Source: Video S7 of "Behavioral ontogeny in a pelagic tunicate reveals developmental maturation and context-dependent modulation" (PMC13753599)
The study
The authors film the planktonic tunicate Oikopleura dioica as larvae, juveniles and adults, track body points with DeepLabCut, and sort posture and movement into states with a hidden Markov model.

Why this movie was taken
It is an example of juvenile behaviour that the model assigned to one state, called S1. Juveniles were wild-derived, untreated, 16-18 h after fertilization, in filtered sea water in a circular agarose arena 10 mm across and 3 mm deep. Infrared light (850 nm), monochrome camera, no fluorescent marker; the methods say dark-field, but the background here is bright. Single panel. Recordings were made at 30 frames per second; the playback rate of this clip is not stated. Tracking calibration was 11.56 µm per pixel, not confirmed for this file; no scale bar or clock is visible.

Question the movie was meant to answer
What body posture and movement does the animal show during this state?

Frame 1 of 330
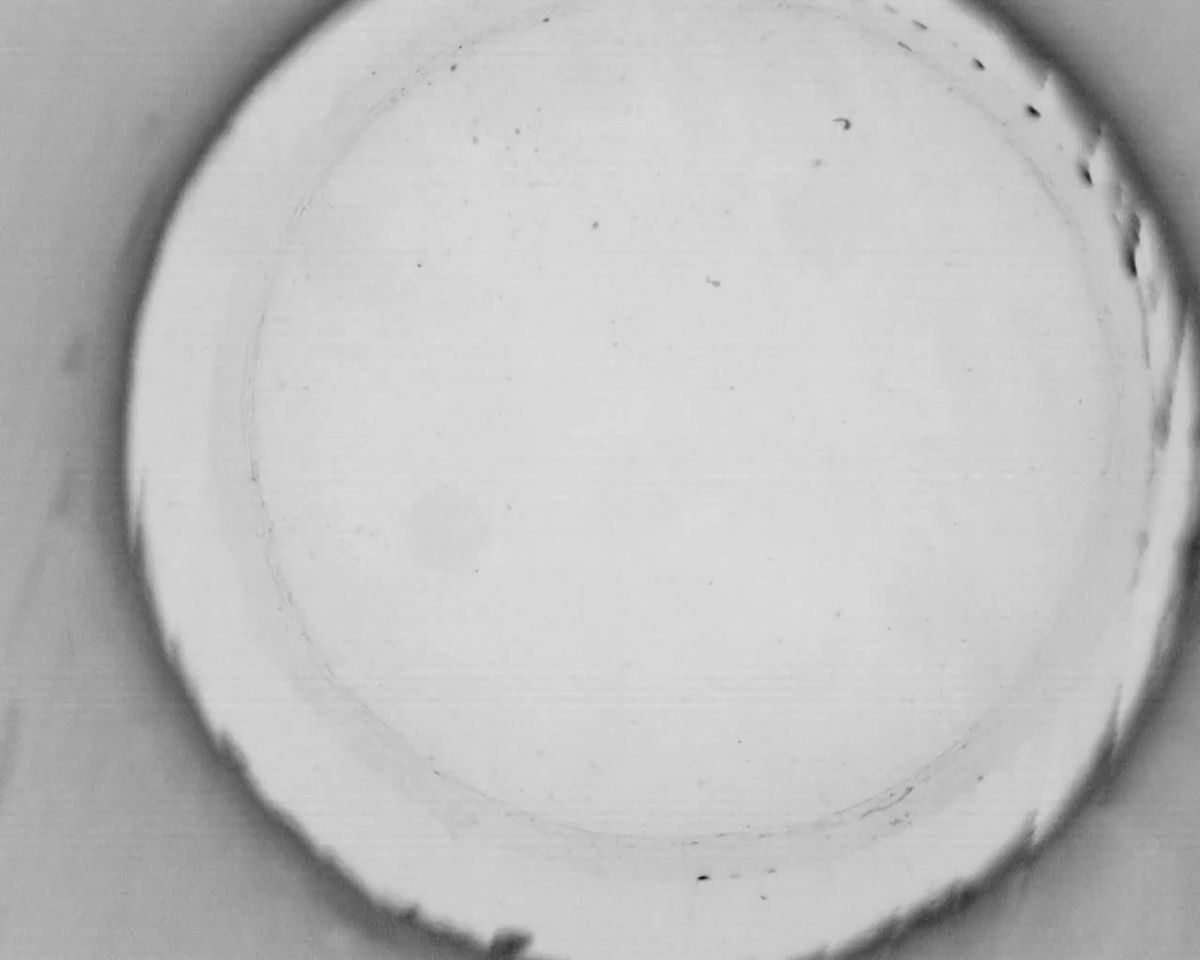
The system is a juvenile *Oikopleura dioica*, a tunicate that keeps its chordate tail for life. From other work, its compact trunk holds the brain, gut and house-secreting epithelium, while the tail carries a notochord, a nerve cord and two bands of muscle cells. Motor neurons, many in the caudal ganglion near the tail base, drive the two bands, whose alternating contraction beats the tail (PMC10688231). Sustained beating propels a free animal or pumps water through its mucous house, and one-sided or weak contraction bends the tail without much travel. The tail shifts to its juvenile angle beneath the trunk at about 10 h after fertilization (PMC7921577), so it should be in place by 16-18 h. The recording probes which of these motor outputs the model grouped as S1.

The likeliest juvenile is the small hooked body inside the arena floor, away from the agarose wall, with a denser, thicker end and a thin curved process. It measures roughly 0.25-0.3 mm along its curve at the stated calibration. I read these provisionally as trunk and bent tail, since a curled fragment could look the same and a smaller irregular particle lies nearer the centre. Without labels, only light absorption and scattering show the body, so nerve, muscle and any transparent house are not resolved. One frame cannot separate a held bend from one phase of a beat.

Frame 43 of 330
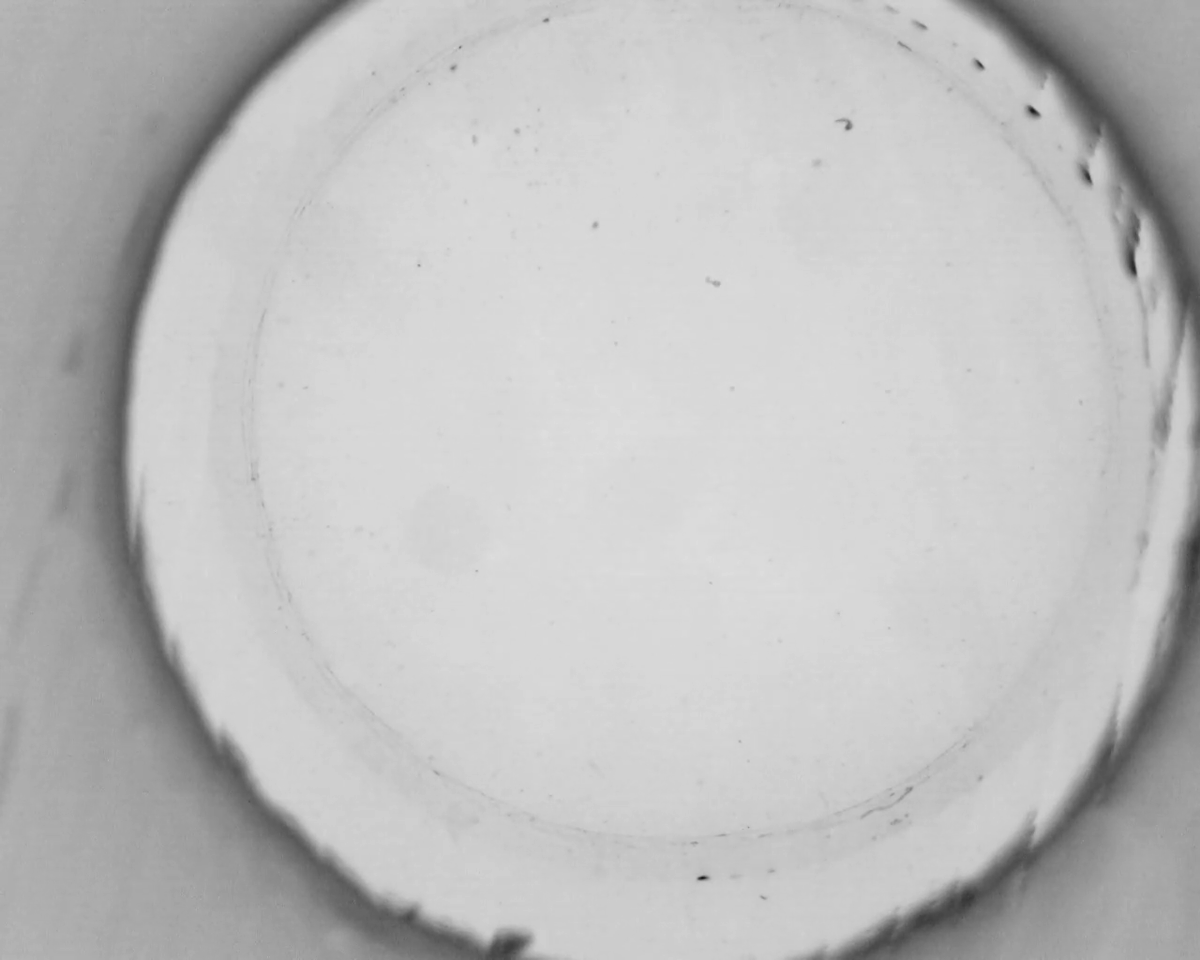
The juvenile makes one strong tail flexion and then relaxes, without swimming away. It first holds a loose bend for about 12 frames. From frame 13 the tail folds toward the trunk within about two frames, some 0.07 s if playback matches recording, and stays folded. At frames 20-21 it closes further, so that tail and trunk form an almost complete ring. The tail then swings back out over the next 5-6 frames and creeps toward its starting curve by frame 43. The distance from tail tip to trunk falls from about 0.17 mm to 0.07 mm and recovers to about 0.16 mm.

The smaller particle nearer the centre keeps its shape throughout, so the change belongs to the hooked body, which is evidently the living animal, its thick end the trunk and its thin process the tail. The tail never crosses to the other side of the trunk, so this is a single flexion, not a cycle of alternating strokes. A brief burst of motor drive to one tail muscle band, pulling against the notochord, would produce it; the quick closing and slower reopening suggest active contraction followed by muscle relaxation and elastic recoil. The trunk rocks by only 0.01-0.03 mm, so the fold gives almost no propulsion.

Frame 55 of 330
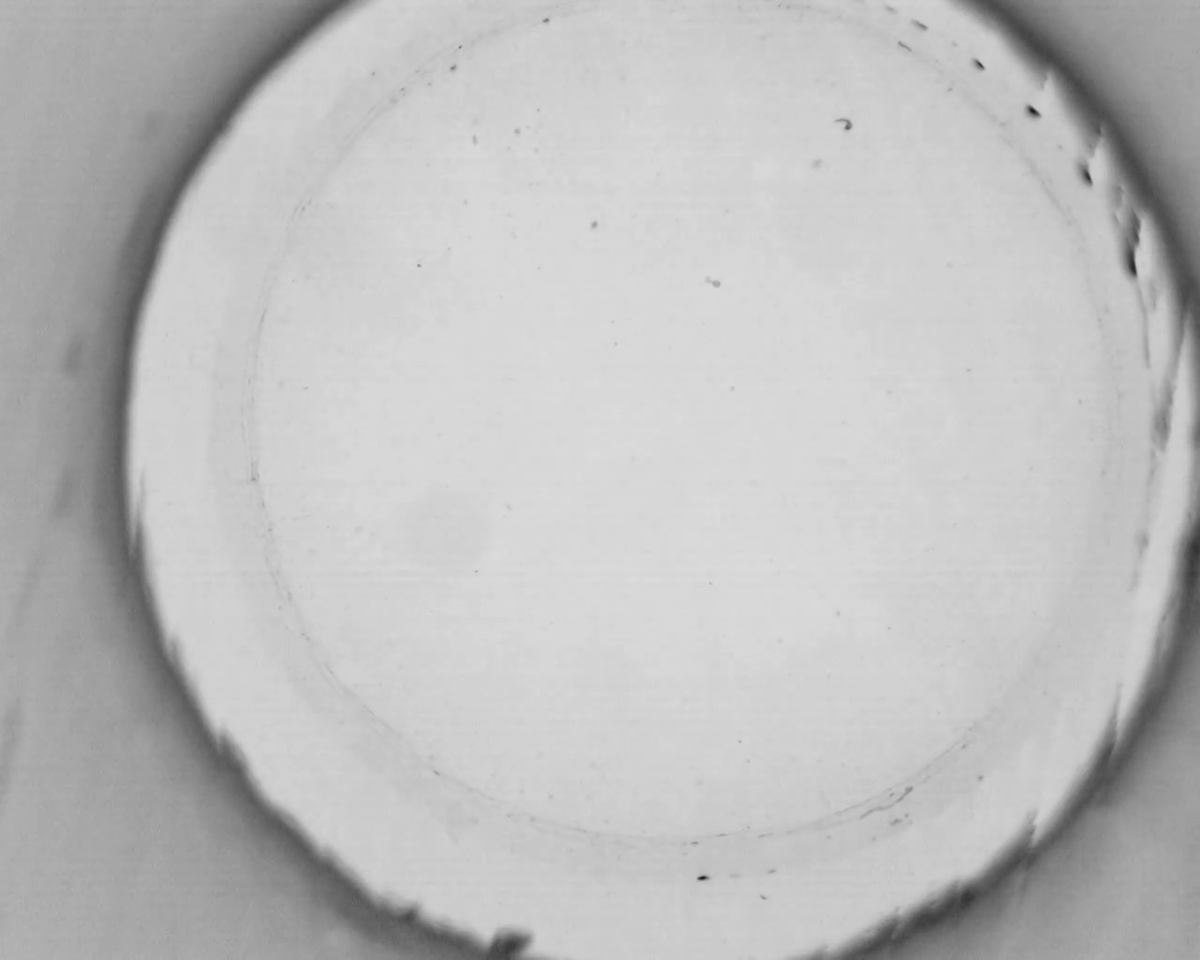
The juvenile is quiet after its tail flexion, holding the trunk in place and the tail in an open hook, with no travel and no resolvable stroke. The tail has almost finished returning to its earlier curve, and any remaining change is at the limit of resolution. If playback matches the recording rate, this interval lasts about 0.4 s.

Alternating contraction of the two muscle bands should show within that time as a reversing bend or displacement, so rhythmic motor drive is probably absent. The open hook now looks like the resting posture to which the tail returns. Low steady tone on one side, or the passive shape of the notochord and tail sheath, could set it; the frames cannot tell these apart.

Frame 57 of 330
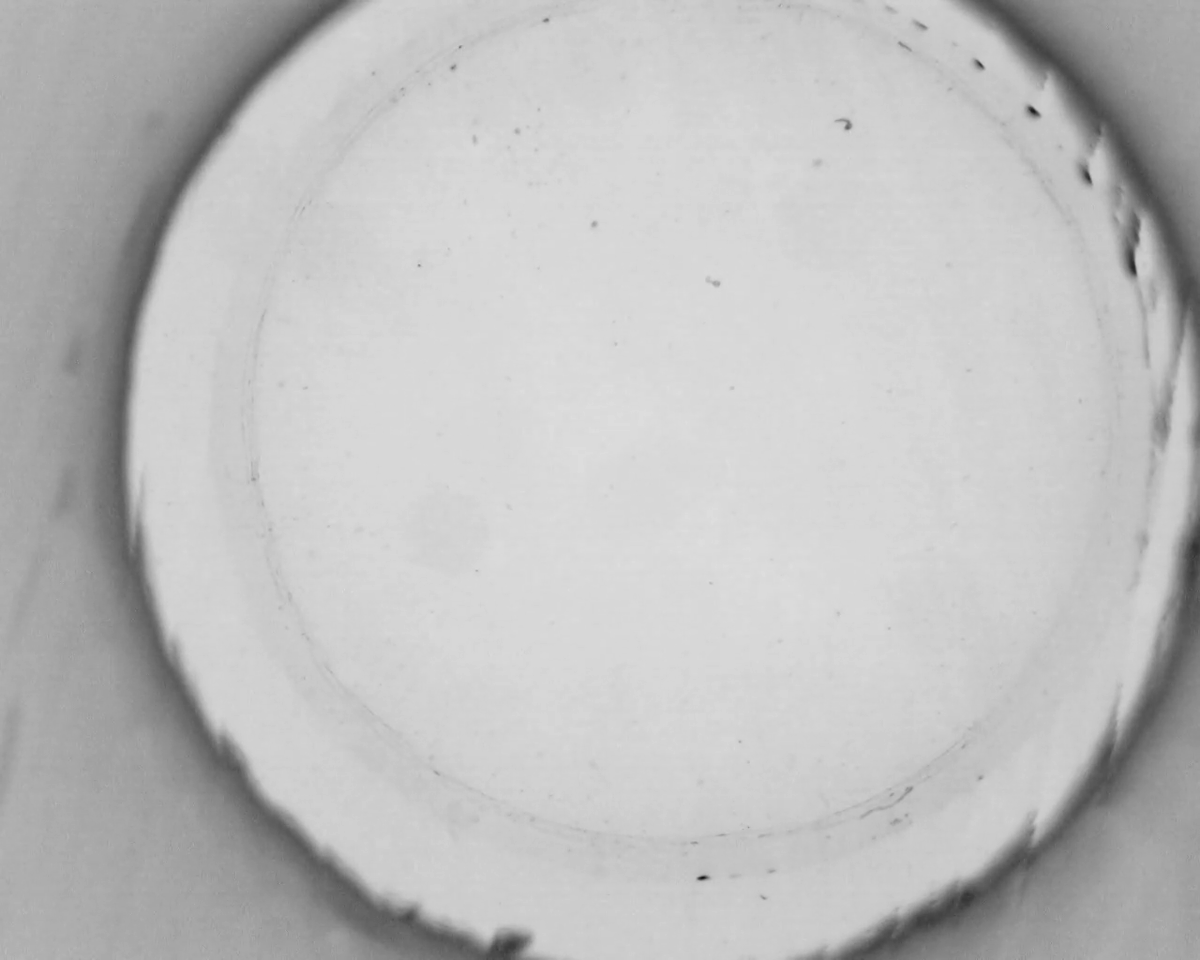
The juvenile remains quiet in its open hook, trunk and tail keeping the same place and curve across two further frames. If playback matches the recording rate, this adds only about 0.07 s. That is too short to show a lasting inactive state by itself, but it extends the rest that followed the flexion, with no sign that the tail is folding again or beating.

The lack of change between adjacent frames argues against a vigorous stroke at this moment, since the earlier fold took only about two frames to form. It cannot separate weak steady muscle tone from a passive bend held by the notochord and surrounding tissue, or rule out movements too small to resolve.

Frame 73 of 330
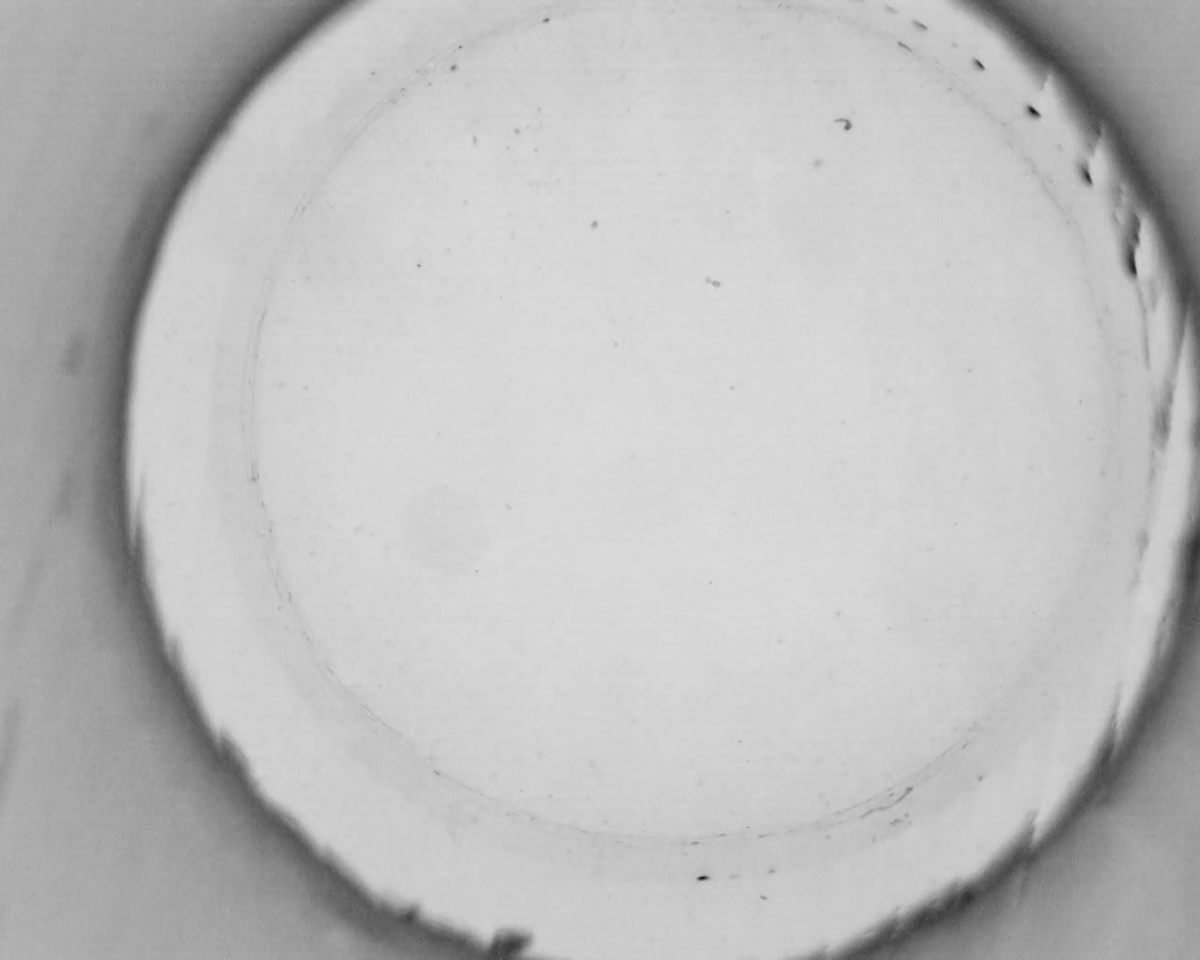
The juvenile keeps resting: trunk and tail neither travel nor change their bend for about 0.5 s more if playback matches recording. No frame of the interval shows the tail folding, so the earlier flexion was an isolated movement and has not led into a swimming bout. A caudal motor circuit without rhythmic output would allow this, with passive stiffness of the notochord or weak muscle tone holding the curve.

The animal looks short, about 0.25-0.3 mm along its curve. The trunk accounts for only about a third of that. In other work, 1-day-old animals have a trunk near 0.14 mm (PMC10688231), and the tail is usually several times longer than the trunk. The hooked tail is therefore probably foreshortened, angled in depth, or too transparent at its tip to be seen whole.

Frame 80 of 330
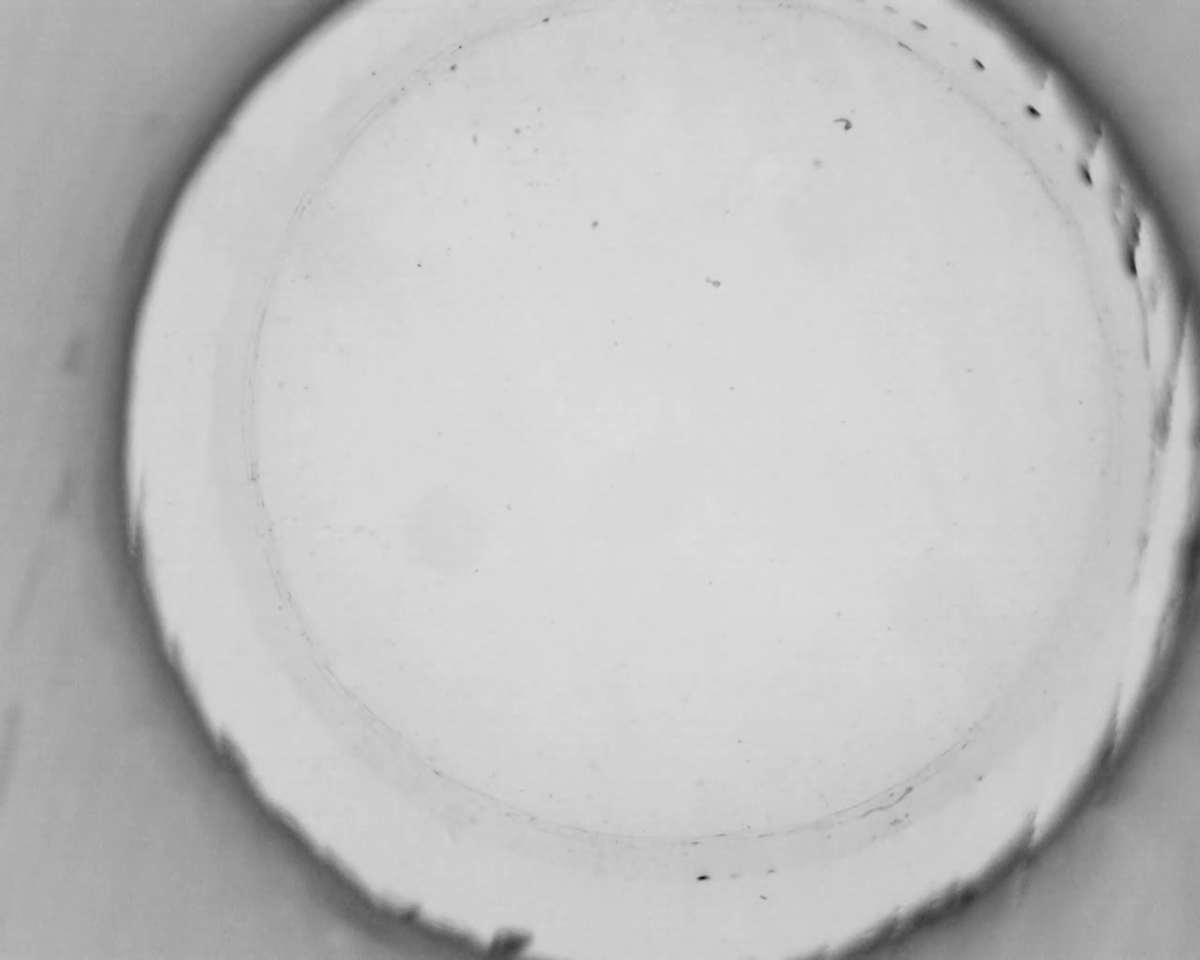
The juvenile is still at rest, its trunk fixed and its tail held in the same open hook through every frame of this interval, about 0.23 s if playback matches recording. In other work, *Oikopleura dioica* pumping in its house beats the tail about 3 to 11 times a second, faster in warmer water (PMC10688231), so at all but the slowest of these rates a beating bout should have shown the bend reversing or the body shifting.

The caudal motor neurons are therefore probably not driving the two muscle bands in alternation. Steady contraction on one side, or passive stiffness of the notochord, could each hold the hook, and the frames cannot tell active holding from rest.

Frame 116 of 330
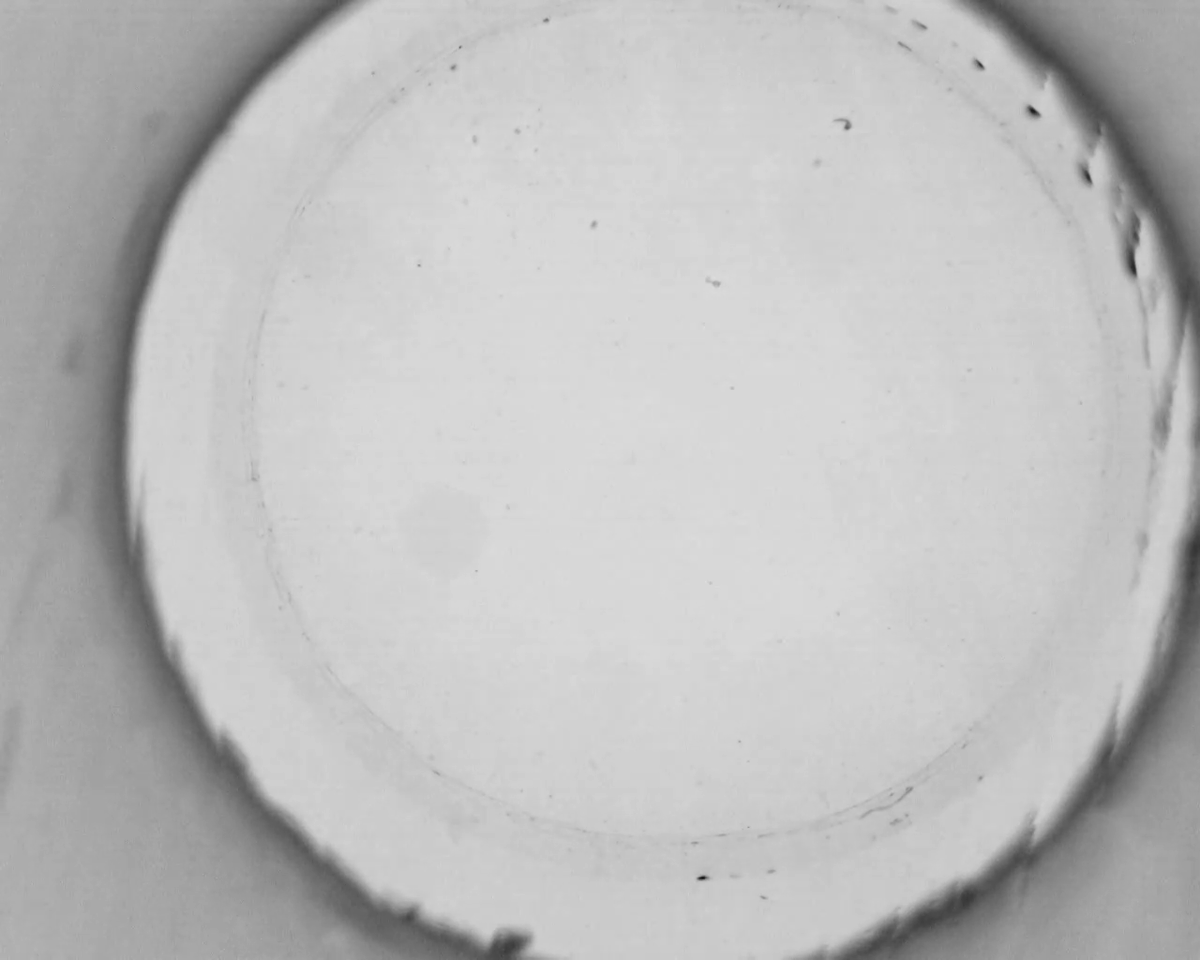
The juvenile stays inactive for another 36 frames, about 1.2 s if playback matches recording, its trunk in place and its tail in the open hook. No flexion or stroke occurs in any frame, so the rest since the last flexion now spans about three seconds.

Its fixed position also says something about support. A suspended animal that is not beating should slowly sink or drift with any water movement, and a strong tail fold should have pushed it, yet the body has stayed within about 0.03 mm of where it began. It probably rests on the agarose floor or is lightly stuck there, although depth cannot be seen from above. A resting animal on the floor would need no propulsion to keep its place.

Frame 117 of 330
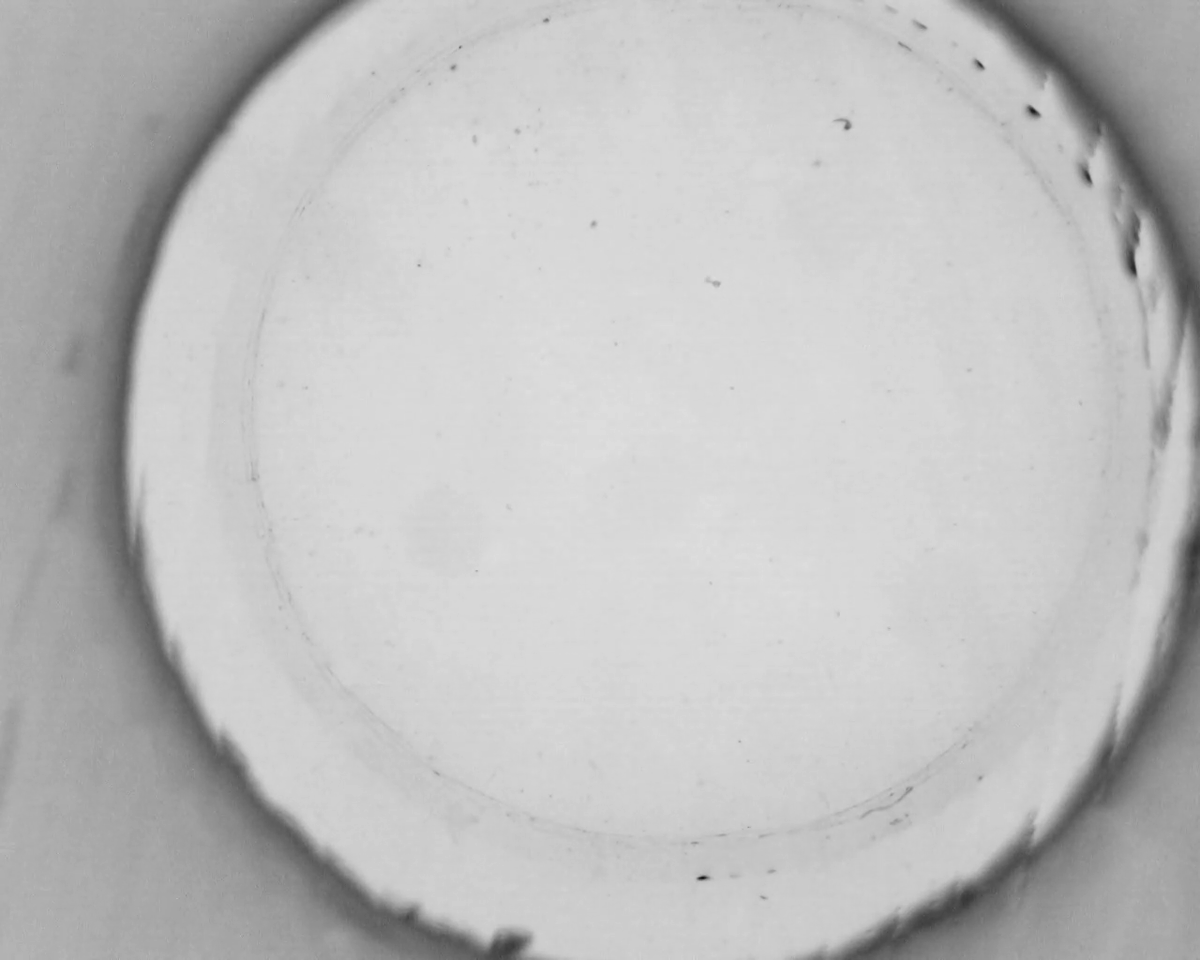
The juvenile does not visibly change from one frame to the next, about 0.03 s if playback matches recording: the trunk keeps its place and the tail its bend. The earlier fold took only about two frames, so a single step could catch the start of another, and it shows none. It cannot tell a resting caudal motor circuit from weak steady muscle tone.

No other body swims through the middle of the arena. A thin transparent tail tip or a house could still be hidden by compression, so the visible hook may not be the whole tail.

